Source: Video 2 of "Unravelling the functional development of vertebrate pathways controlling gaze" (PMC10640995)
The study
The authors use isolated lamprey head preparations, with brain and eyes exposed, to ask when the circuits that move the eyes become functional. They stimulate brain areas, the labyrinth or the eyes, and combine eye tracking, electrical recordings and tracer injections at different life stages.

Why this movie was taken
It is part of the comparison of eye movements between larvae and older animals. It shows one eye of an older lamprey, probably a postmetamorphic sea lamprey (the text cites it for late metamorphic, postmetamorphic and adult animals; the exact stage is not printed). A camera faces the eye while the brain is stimulated electrically with four pulses at 10 Hz, probably in the anterior octavomotor nucleus, a vestibular centre. Right: the eye, with purple and cyan dots that are probably DeepLabCut tracking labels, not stains. Left: a blue trace drawn as the movie runs, presumably eye position; it has no axes. No clock or scale bar is printed.

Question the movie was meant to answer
Does the eye move when the brain is stimulated, and if so, with what time course?

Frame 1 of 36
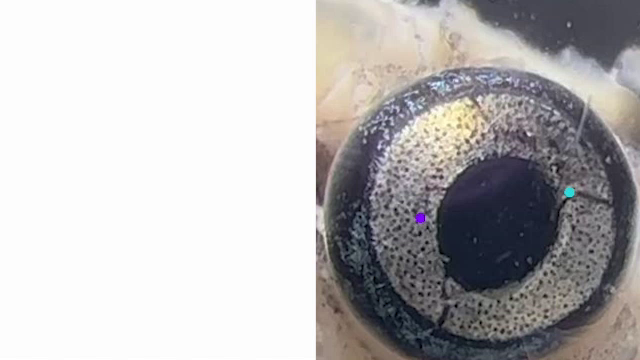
This is the eye of an isolated lamprey head, a camera-type eye turned in its orbit by six extraocular muscles. The well-formed eye, with a large dark pupil and a reflective iris speckled with dark pigment, fits a postmetamorphic animal; larval lampreys have small, immature eyes beneath the skin. The iris sheen probably comes from light-reflecting crystals and the speckles from melanin-containing cells.

From other work, oculomotor, trochlear and abducens motoneurons drive these muscles. Vestibular neurons in the octavomotor nuclei, including the anterior one, relay head-motion signals from the labyrinth to them, so that the eye counter-rotates and gaze stays steady as the animal swims. Stimulating the brain, probably in the anterior octavomotor nucleus, bypasses the labyrinth and asks whether the path from vestibular centre to motoneuron to muscle can move the eye, and how quickly. Four pulses at 10 Hz span about 0.3 s, so the eye might follow each pulse or summate them into one sustained deviation.

The eye is probably at rest now: the trace is still empty, and this frame supplies the starting position. The two tracking points lie on the iris on opposite sides of the pupil, so they can report the eye's rotation once it moves.

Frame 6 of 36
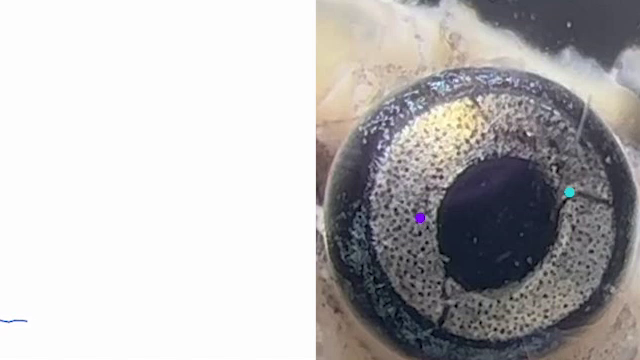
The eye is holding still: the iris, pupil and both tracked points keep their places in the orbit, and the newly drawn trace runs almost flat. Its one shallow dip matches no visible rotation and is probably tracking jitter, not a twitch.

The six extraocular muscles are therefore either quiet or in balanced, steady tension; the movie cannot separate these, because passive stiffness of muscle and orbital tissue could also hold the eye in place. No spontaneous drift or beating appears over this short stretch, so a later deviation would stand out against a stable baseline and be easier to attribute to the brain stimulus. The pulses have probably not yet been delivered, although no stimulus marker is shown, so a delay between stimulus and movement cannot be ruled out.

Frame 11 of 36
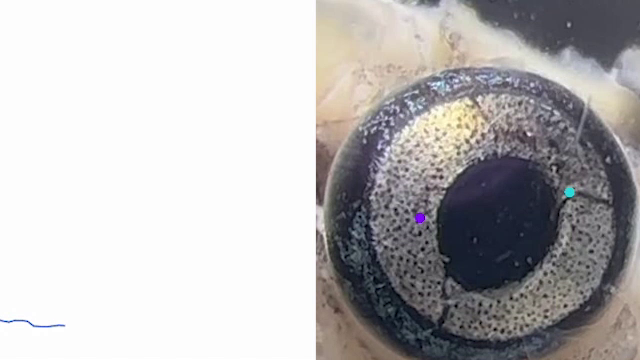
The eye is still essentially at rest, with no visible rotation: the iris pigment spots, the pupil edge and both tracked points keep their places relative to the surrounding orbital tissue. If the vestibular centre were already driving the motoneurons strongly, contracting extraocular muscles should have carried the whole iris pattern along together, and they have not.

The trace does make one small downward step early in the interval and then stays level. Because it persists, it differs from the earlier brief dip. It could be a slight settling of the eye, too small to see here, as muscle tension or orbital tissue relaxes, or a small shift in the tracker's estimate. A first weak response to stimulation is possible but less likely, since nothing builds on it and no repeated steps suggest pulses at 10 Hz. The baseline is therefore stable only to within about this step, and an evoked movement would need to exceed it clearly.

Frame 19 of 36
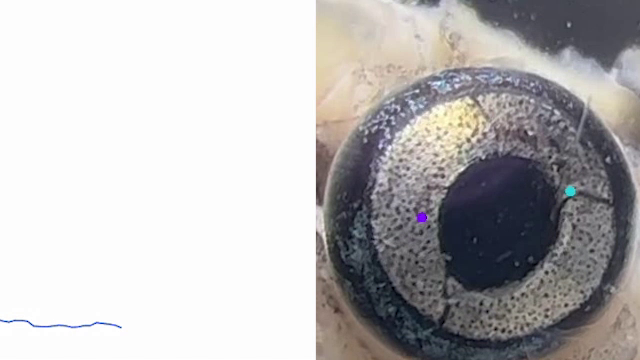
The eye stays at rest for nearly the whole interval, then in the last frame begins to move. Iris, pupil edge and both tracked points shift together, slightly toward the side of the iris carrying the second point and almost as much toward the exposed tissue above the eye, while the surrounding orbital tissue holds its place. The iris speckles blur, as they would if the globe turned during the exposure. A shared shift of iris and pupil fits the globe beginning to turn better than an error in one label. It is small, but it stands well clear of the earlier frames, in which the iris pattern did not move measurably; the next frames must show whether it grows.

The trace only rises slightly and dips back to about its earlier level, with no steps at 10 Hz. If this is an evoked onset, vestibular drive has probably just reached the motoneurons, and one group of extraocular muscles is starting to overcome its antagonists and orbital stiffness. Without a stimulus marker, latency cannot be read.

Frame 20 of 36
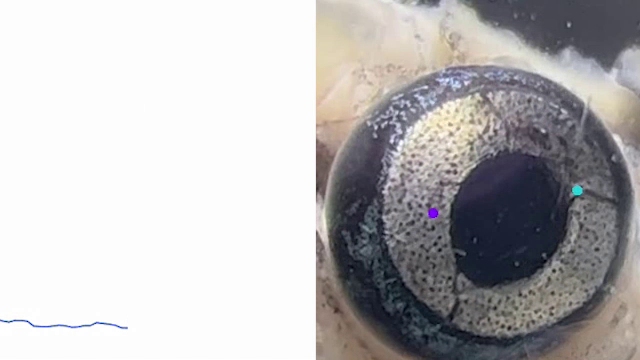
The eye is now clearly turning in its orbit, so one set of extraocular muscles is probably pulling harder than its antagonists and the orbital stiffness. The pupil, iris speckles and both tracked points move together toward the second point's side and somewhat toward the exposed tissue above the eye, while the globe's outline and surrounding tissue hold nearly still. The iris pattern also rolls by about 1° in the camera's view, so the pull is oblique, as when an oblique muscle joins in or a rectus pulls off-axis. The first point moves farther than the second, and more dark rim is exposed behind the trailing iris, as expected of a turning sphere rather than a sliding preparation. This supports the earlier hint of an onset.

Most of this turn appears within one frame step, suggesting a brisk, synchronous volley from the motoneurons, probably evoked by the vestibular stimulus. Direct current spread to motoneurons or their axons could look the same. The active muscle and the pulse responsible cannot be identified. The trace is still flat although the eye has turned. It also began two frames into the movie, so it probably lags the video slightly; the unmoving iris is the better evidence that the eye was at rest before.

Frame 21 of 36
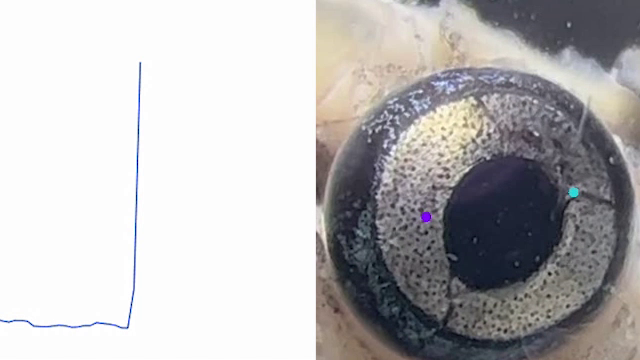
The eye has already started to swing back: pupil, iris speckles and both tracked points move together toward the first point's side and slightly away from the exposed tissue above the eye, reversing the last turn. Again the first point moves farther, as expected of a rotating globe. The pull has therefore probably faded, letting stretched antagonists and orbital tissue recoil, which suggests a brief, twitch-like contraction rather than a held deviation. Active pull by the antagonists could look the same. A return after one pulse, with more to come, is possible, but without stimulus marks this remains a guess.

The trace now climbs steeply, a small step followed by a very large one. That matches the faint onset and brisk turn already seen, in about the same proportion as the movements of the first point, so the trace probably follows that point's sideways position with a short lag. The response far exceeds the baseline wobble.

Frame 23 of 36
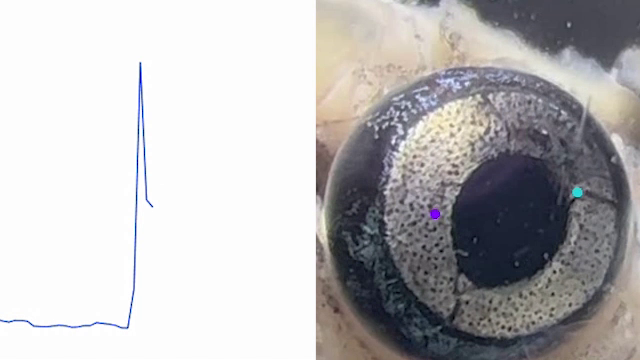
The eye pauses partway through its return and then turns again, so a second contraction has probably reached the same muscles before they fully relaxed. At first the pupil and iris speckles barely move. Then iris, pupil and both tracked points swing together toward the second point's side, the first point again moving farther and tilting slightly toward the exposed tissue above the eye. This repeats the first turn's direction, which fits renewed drive through the same motoneurons.

The trace falls steeply from its peak to about half height, then nearly levels. With the lag of about one frame, this matches the back-swing and the pause; the new turn is not yet drawn. The first relaxation was therefore incomplete, so the earlier "brief twitch" reading needs widening: the eye probably makes twitch-like steps on a residual deviation, as when pulses partly summate. One turn per 10 Hz pulse is attractive, but rebound or continued firing after a single pulse could also produce a second turn.

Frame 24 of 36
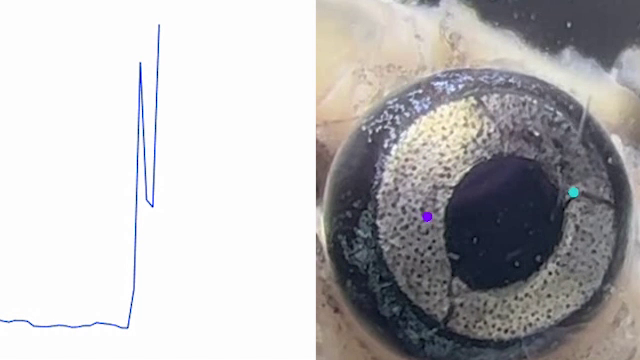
The eye is swinging back for a second time, so the second pull has probably faded and stretched antagonists and orbital tissue are recoiling. Pupil, iris speckles and both tracked points move together toward the first point's side and slightly away from the exposed tissue above the eye, the first point again moving farther.

The trace, still about one frame behind, now draws the second turn, and its peak passes the first. The added step is smaller than the first turn but starts from the incomplete relaxation, as expected if successive contractions partly summate. Growing synaptic drive could contribute, but the movie cannot show it. A passive elastic rebound should shrink, so that explanation is now weaker; repeated motoneuron firing after one pulse remains possible.

The two turns peak three frames apart, about 0.1 s if the video runs near 30 frames per second. That would match one turn per 10 Hz pulse, but the frame rate is not given.

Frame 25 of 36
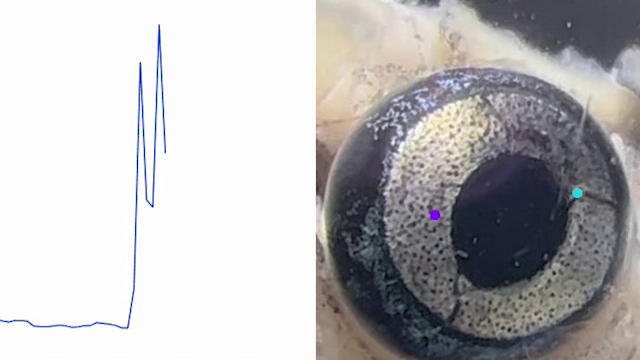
The eye is turning for a third time, so motoneuron drive has probably reached the same muscles again before they relaxed. Pupil, iris speckles and both tracked points move together toward the second point's side, the first point about twice as far, while the orbital tissue holds still. The shared sideways direction favours renewed activation of much the same muscles over alternating pulls by antagonists. The eye is carried less toward the exposed tissue above it, however: its path from rest now slopes about 10°, against about 21° in the first turn and 15° in the second. The balance among muscles may therefore be shifting, or the orbit may yield differently along different axes.

The trace, still slightly behind, draws the second back-swing. It falls about as far in one step as after the first turn, but from a higher peak, so the eye stays farther from rest when the next pull begins. This strengthens the case for partial summation, without evidence that the muscles relax more slowly.

Movement resumes by the second frame after the second peak; whether the third turn has peaked is not yet clear. Three turns fit one response per pulse better than a single rebound, although repetitive motoneuron firing remains possible.

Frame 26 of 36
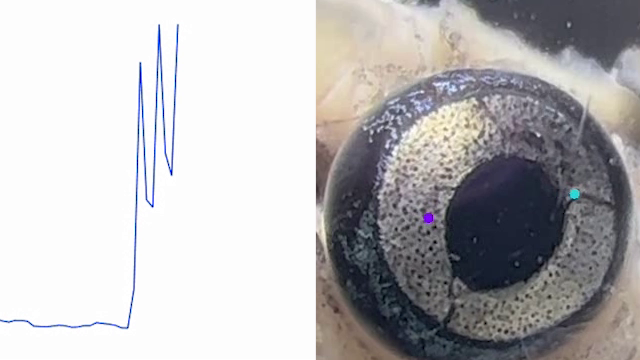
The eye is relaxing from its third turn: iris, pupil and both tracked points swing together toward the first point's side, away from the exposed tissue above, and the first point again moves farther. The pull has probably faded while the orbit's elasticity and stretched antagonists bring the globe back.

The trace now draws a further small fall, then the steep third turn. This trough sits higher than the first, so residual deviation is growing, as expected when contractions partly summate. The third peak only matches the second, however, and its upstroke is shorter. The tracked point itself went no farther on the third turn than on the second, so the limit lies in the eye and not in the plot's upper edge. Rising orbital resistance or motoneuron or muscle fatigue could set it.

The three peaks are evenly spaced, three trace points apart, which favours one turn per pulse over irregular rebound, though rhythmic motoneuron firing is not excluded. The trace gains two points in about every fifth frame step, this one included, so the movie probably skips one recorded sample in six. That would fit 30 samples per second shown at 25, which makes three points 0.1 s, the interval of 10 Hz pulses.

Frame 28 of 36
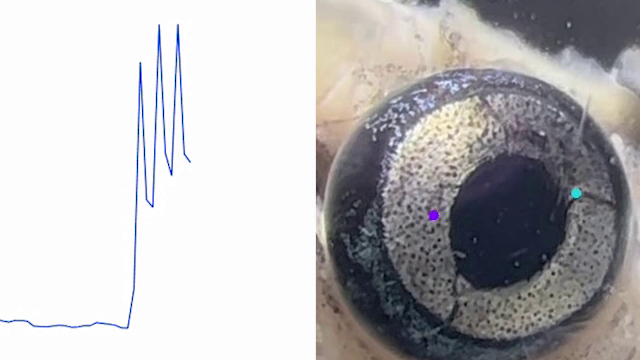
The eye pauses, then turns for a fourth time, so motoneuron drive has probably reached the same muscles again while they were still partly contracted. Pupil and iris speckles first hold almost still, then swing toward the second point's side and slightly toward the exposed tissue above the eye, with the first point moving much farther.

The trace, behind the video, draws the third relaxation: a steep fall, then a slow one. This trough again sits higher than the last, but by a smaller step. The residual deviation therefore seems to be approaching a plateau, as expected when each twitch adds to tension that orbital stiffness and antagonists increasingly oppose.

The fourth turn arrives on the same rhythm, three trace points after the third peak if the lag is one point. Four turns match the four pulses, strengthening the one-turn-per-pulse reading. If it is right, no fifth turn should follow and the eye should relax toward rest; further turns would point to self-sustained motoneuron firing.

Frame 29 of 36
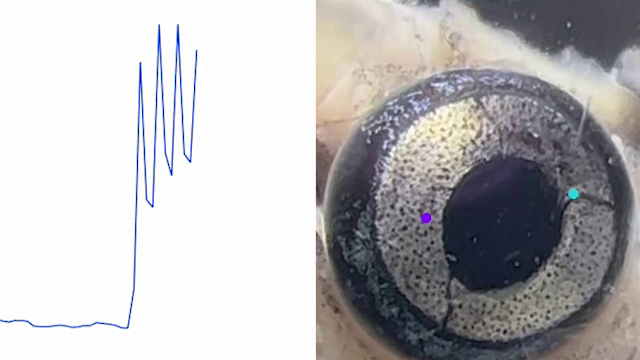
The eye is relaxing from its fourth turn, probably because the pull has faded again and stretched antagonists and orbital tissue are recoiling. Iris speckles, pupil and both tracked points swing together toward the first point's side, that point moving about three times as far, while the surrounding tissue stays put. The iris is still displaced sideways and slightly rolled, yet it already sits a little below its resting height, away from the exposed tissue. The residual deviation therefore no longer points the way the turns did.

The trace, slightly behind, now draws the fourth upstroke, three points after the third peak, so the rhythm holds. It stops below the second and third peaks although it started from the highest trough. Each upstroke has been shorter than the last, and the tracked point shows the same decline. Successive pulses therefore seem to add less movement: synapses may be depressing, fewer motoneurons firing, or the muscle tiring or working against stiffer tissue. With only about three samples per turn, the true peak could also have been missed.

Whether the eye now relaxes fully or turns a fifth time is still open.

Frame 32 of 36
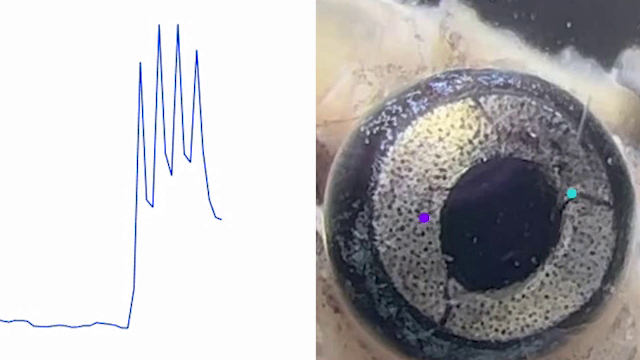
The eye is relaxing without turning a fifth time, so the rhythmic drive to its muscles has probably ended with the fourth pulse. Iris, pupil and both tracked points creep toward the first point's side, and the trace falls smoothly past the point where another upstroke was due, three points after the fourth peak. Four turns and then none strongly favours one response per pulse over self-sustained rhythmic motoneuron firing, although no stimulus marks confirm the match.

The relaxation is fast, then slow. The trace ends nearly level, just below the first trough, with over a third of the highest peak's deviation remaining. The iris itself does not stop: its speckles keep creeping back at a fairly steady rate, to about a fifth of their largest sideways shift, so the level stretch is probably tracker error and the trace overstates what remains. The fast part probably reflects twitch tension decaying and elastic recoil. The slow part could come from viscous tissue, slowly relaxing muscle fibres or lingering tonic motoneuron firing; passive eye muscle in monkeys relaxes on many time scales, from about 1 ms to tens of seconds [PMC2660417]. The movie cannot separate these. The small roll fades more slowly than the sideways turn. The eye has not yet returned to rest.

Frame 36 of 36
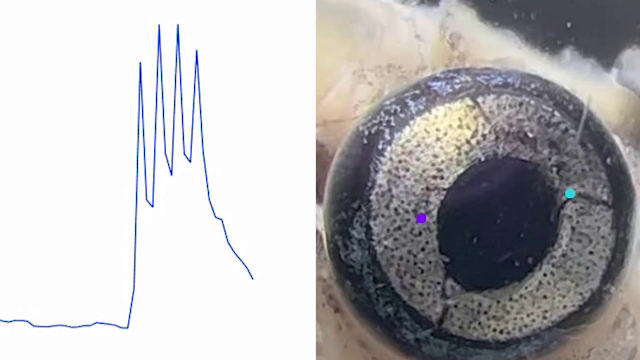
The eye keeps relaxing toward rest, with no further turn, so the drive to its muscles has probably stayed off. Iris, pupil and both tracked points creep toward the first point's side. The trace now runs about three turn intervals past the fourth peak without another upstroke, further weakening self-sustained rhythmic firing.

The trace dropped again after its brief level stretch, then declined more gradually. The iris speckles show no such kink and return steadily, so it is probably tracking error and not residual muscle activity. A constant held contraction is now unlikely, but slowly fading motoneuron firing, slow muscle relaxation and viscous orbital tissue all still fit.

The trace ends with about 15% of the highest deviation, but the iris itself is nearly back in its sideways position. What remains is a small roll, about 0.4° or a third of its peak value, with the second point's side of the iris sitting slightly low. Sideways return is therefore almost complete, while the eye's roll has not reset; a muscle or tissue acting on a different axis may relax more slowly. The eye does move when the brain is stimulated: four brisk turns, probably one per pulse, ride on a partly summed deviation that outlasts them. Latency and the exact pathway stay unresolved.

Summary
Six extraocular muscles, driven by oculomotor, trochlear and abducens motoneurons, turn the lamprey eye. Other work shows that vestibular neurons drive these motoneurons to stabilise gaze, and that stimulating the anterior octavomotor nucleus moves the lamprey eye [PMC9365791]; here brain stimulation, probably in that nucleus, bypasses the labyrinth. No clock is printed, so times are in frames. The eye rested through frame 18, began to move at 19, and turned briskly at 20. Iris and pupil rotated together, with a roll of about 1°, then partly swung back, and turned again to the same side around frames 23, 25 and 28. The peaks are three trace points apart. The movie seems to skip one sample in six, as when 30 per second is shown at 25; if so, the interval is 0.1 s, that of 10 Hz pulses. Each turn began before the last had fully relaxed, so twitch-like contractions probably summed in part. From frame 29 the eye relaxed, with no fifth turn. At frame 36 the lagging trace keeps about 15% of the highest deviation, but the iris is nearly back sideways and keeps only a small roll.

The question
Yes, the eye moves, but the movie answers the question only partly. Movement is clear: a quiet baseline (frames 1–18) gives way to whole-globe rotation by frame 20, far above baseline wobble. The time course is visible in outline: four evenly spaced turns (frames 20–28) riding on a residual deviation, then slower relaxation (29–36). Four turns and no fifth strongly suggest one per pulse. However, there are no stimulus marks, time axis or calibrated position, so latency, speed and angle of gaze cannot be measured. About three samples per turn may miss true peaks. Nor can the movie distinguish vestibular drive from current spreading to motoneurons, or show any larval difference.

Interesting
1. Rising troughs, shrinking upstrokes. Each turn starts farther from rest but adds less, in the tracked point as well as the trace, so the plot's edge is not the cause. The troughs could mean partial twitch fusion; the shrinkage, stiffening load, synaptic depression or muscle fatigue. I am fairly confident of the pattern, unsure of the cause. Vary pulse frequency while recording nerve discharge and muscle tension.

2. Relaxation outlasts the turns. After the fourth turn, deviation fades over at least three turn intervals. The kink in the trace is absent from the iris and is probably tracking error. Viscous orbital tissue, slow muscle fibres or fading motoneuron firing could explain the slow tail, which is clear. Compare nerve recordings with the recoil of a passively displaced eye after neuromuscular block.

3. One side, but a changing slope. All four turns go to the same side, with no active reversal evident, yet their tilt toward the exposed tissue above the eye shrinks from about 21° to 8°, and a third of the roll remains after the sideways return. More than one muscle may act, with parts that tire, sum or relax at different rates; uneven orbital stiffness could do the same. I am fairly sure of the pattern, unsure of the cause. Record from individual muscles or cut their nerves, and move the stimulating electrode.

